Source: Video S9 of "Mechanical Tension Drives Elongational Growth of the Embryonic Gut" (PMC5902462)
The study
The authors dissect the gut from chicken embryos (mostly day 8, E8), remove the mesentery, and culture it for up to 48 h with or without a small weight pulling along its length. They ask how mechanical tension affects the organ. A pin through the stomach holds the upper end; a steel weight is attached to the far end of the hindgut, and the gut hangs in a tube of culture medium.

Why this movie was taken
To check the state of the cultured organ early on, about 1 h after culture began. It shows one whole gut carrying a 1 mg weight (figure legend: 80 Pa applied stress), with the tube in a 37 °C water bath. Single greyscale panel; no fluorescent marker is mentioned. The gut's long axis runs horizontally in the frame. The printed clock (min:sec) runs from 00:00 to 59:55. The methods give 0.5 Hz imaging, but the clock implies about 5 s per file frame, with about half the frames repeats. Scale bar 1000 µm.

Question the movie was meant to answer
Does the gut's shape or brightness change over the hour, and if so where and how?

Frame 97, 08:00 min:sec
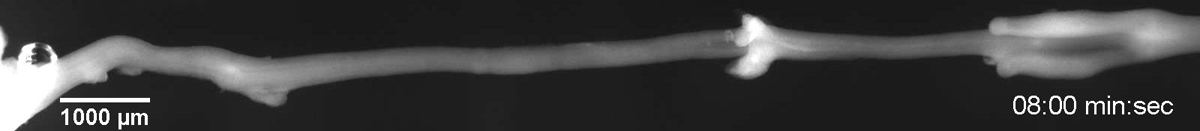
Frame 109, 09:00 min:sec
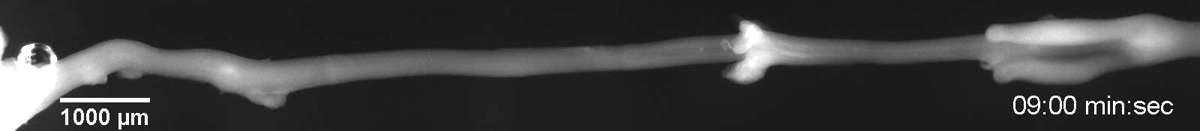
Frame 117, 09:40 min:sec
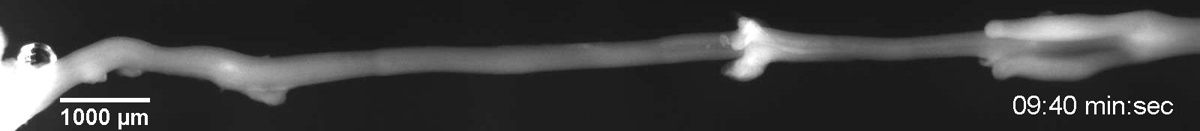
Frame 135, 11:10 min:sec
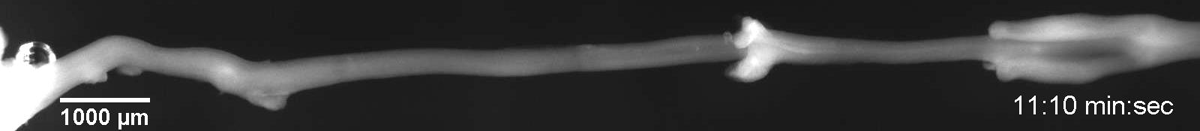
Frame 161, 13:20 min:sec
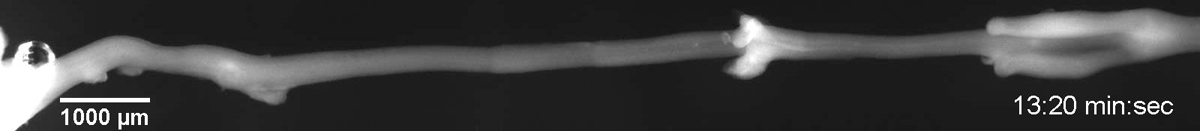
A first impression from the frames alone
New rings often start a short way ahead of an oncoming ring, as if the arriving ring triggers them at a distance. Seen in frames: in several tracked cases a start appears shortly before an oncoming ring arrives, and the two then cancel. Examples are 07:30 (met by 08:00), 10:35 (10:50), 16:40 (17:00), 37:25 (37:40), 41:50 (as a duodenal ring arrives) and 56:25. At 12-14 µm/s each way, these delays imply starts only a few hundred micrometres ahead of the ring. Inference: the oncoming ring may push luminal fluid or tug the wall axially, so that recovered muscle ahead is stretched and fires. Activity would then jump forward mechanically as well as spread from cell to cell, and the applied tension could tune this. Alternative: muscle ahead of a ring is simply the longest rested and due to fire, or the cases are coincidental.

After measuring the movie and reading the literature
New gut rings start in longest-rested muscle
In one chick embryo gut, 16 of 35 new contraction rings started roughly half to one millimetre ahead of an arriving ring, but this is no more than expected once one allows for how long that muscle had rested, so there is no sign, short of a weak effect, that the arriving ring triggers them.

The deciding tests, a drained lumen, a channel blocker or other weights, cannot be run on this movie; what follows is timing in one gut over one hour.

Rings of constriction travel mostly towards the caeca at about 12.6 µm/s. A space-time plot of wall brightness shows them clearly. Many lines are zigzags: a new ring starts ahead of an arriving one, splits in two, and the backward half meets the old ring and both stop. Five of the reader's six cases are exactly this; at 41:50 no separate start is seen. Of 35 midgut starts, 16 have an oncoming ring 0.4-1.1 mm away and 16 have none within 2 mm.

Does the arriving ring cause the start? Muscle in front of a ring is usually the longest rested, and starts become more frequent with rest time up to about 3 min. Compared with moments of similar rest time at nearby positions, 14 of 26 starts have a ring 300-1200 µm away against 12.0 expected (p=0.25). In the hindgut it is 2 of 7 against 1.8. A simulation using only rest time, position and the observed ring entries gives 46% within 1.2 mm, compatible with the observed 54%; adding 3-fold triggering gives 67%.

Some measurements point the other way. A shuffle that ignores rest time gives p=0.011 for the same window, and an early matched version gave p=0.03 until the unresolvable zone below 300 µm was excluded on both sides. A mechanical cue does exist: the tube is 3-4 µm wider just ahead of a ring. Start sites are not wider than matched sites before firing, but that test is too weak to decide. Triggering of 5-fold or more is unlikely (P=0.006); 2-fold is not excluded.

The source paper plots the same pattern in Fig 7b without discussing it. Chevalier's earlier study names the starts and cancellations, and his 2022 commentary gives the same account: random firing plus a refractory period, the longest-rested site being likeliest to fire. In the caecum, passing waves suppress nearby origins. Two papers that may bear on stretch responses could not be opened.

The pattern is real; triggering at a distance is not supported, and a published model covers what is seen. The 48 h movie is too faint to test it.

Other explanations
1. Mechanical trigger by pushed fluid or stretch (about 10%). For: the gut is wider ahead of a distal-going ring, +3.2 to +3.6 µm at 200-300 µm, +1.8 at 500 µm, +0.2 at 800 µm (the profile in a check, limited to rings with a clear 2 mm ahead, stays positive to about 1.7 mm). Against: no excess of starts; none of 35 midgut starts below 300 µm, where widening is largest, though one of 8 hindgut starts was at 255 µm and 10 s sampling misses close ones. Start sites with a ring near are +0.25±1.12 µm wider than matched sites 20 s before firing (n=17); with that error and an expected cue of about 0-4 µm, this test is too weak to decide. A 5-fold rate rise at 300-1200 µm would give a count this low with P=0.006 (power 0.94); power is 0.68 for 3-fold (P=0.09) and 0.33 for 2-fold.
2. Local pacemakers, fixed or drifting (about 13%; overlaps with the best explanation). For: regular run of starts at x=359-407 px from 20 to 30 min. Against: starts are spread from x=301 to 624 px.
3. Optical or compression artefact (<2%): rings appear in brightness, width and raw frames.
4. Electrical spread ahead of the visible ring: predicts the same excess as 1, not found; cannot be separated without a voltage or calcium signal.

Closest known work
Nearest: PMC9465477 (opened), Chevalier's commentary: chick gut muscle modelled with random firing and a refractory period; the likeliest next site is where most time has passed since it last fired, waves cancel on meeting, and E8 patterns look like seashell zigzags. Same explanation. What is left as new: only a numerical check on one gut of distance to oncoming rings, with a negative result.
PMC5319669 (passages): names nucleation and annihilation in E5-E9 guts; jejunal speed 12 µm/s at E9; no triggering test in those passages.
PMC8874353 (passages): origins random at E8, confined by E12.
PMC11903454 (passages): in the caecum passing waves reset local rhythm and suppress nearby origins, the opposite of triggering.
PMC11458798 (passages): states that chick contractile waves are gap-junction dependent, mechanosensitive calcium waves, so a stretch trigger is plausible.
PMC4740389 (passages): coupled-oscillator dislocations in mouse intestine.
Not opened, not in the open collection: PMC6826228 and PMC6158196, which may bear on stretch responses.

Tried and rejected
Simple shuffle ignoring rest time: excess at 300-1200 µm (p=0.011), not at 0-1200 µm (p=0.17).
Matched test with the <300 µm zone left in the controls: 14 against about 9.2 (p=0.03, x>=360); it becomes 14 against 12.0 when that zone is excluded on both sides.
Poisson model distance term (p=0.003): comes from a depleted <400 µm bin (1 start), not an excess.
First simulation with made-up ring entries gave 37%; replaced by observed entries, 46%.
Pre-start width at 10 s lag was negative (-1.40±0.84 µm), probably because the new ring was already forming; 20 and 30 s gave no difference.
Two automatic 'starts' (fronts 24 and 27) were branch merges and dropped; the 49.08 min start had a wrong rest time and was corrected to 1.32 min.
Positive control: simulated 3-fold and 6-fold triggering gives 67% and 76% within 1.2 mm.
Could not be run: drained or pressure-fixed lumen, channel blocker, different weights, a second gut.

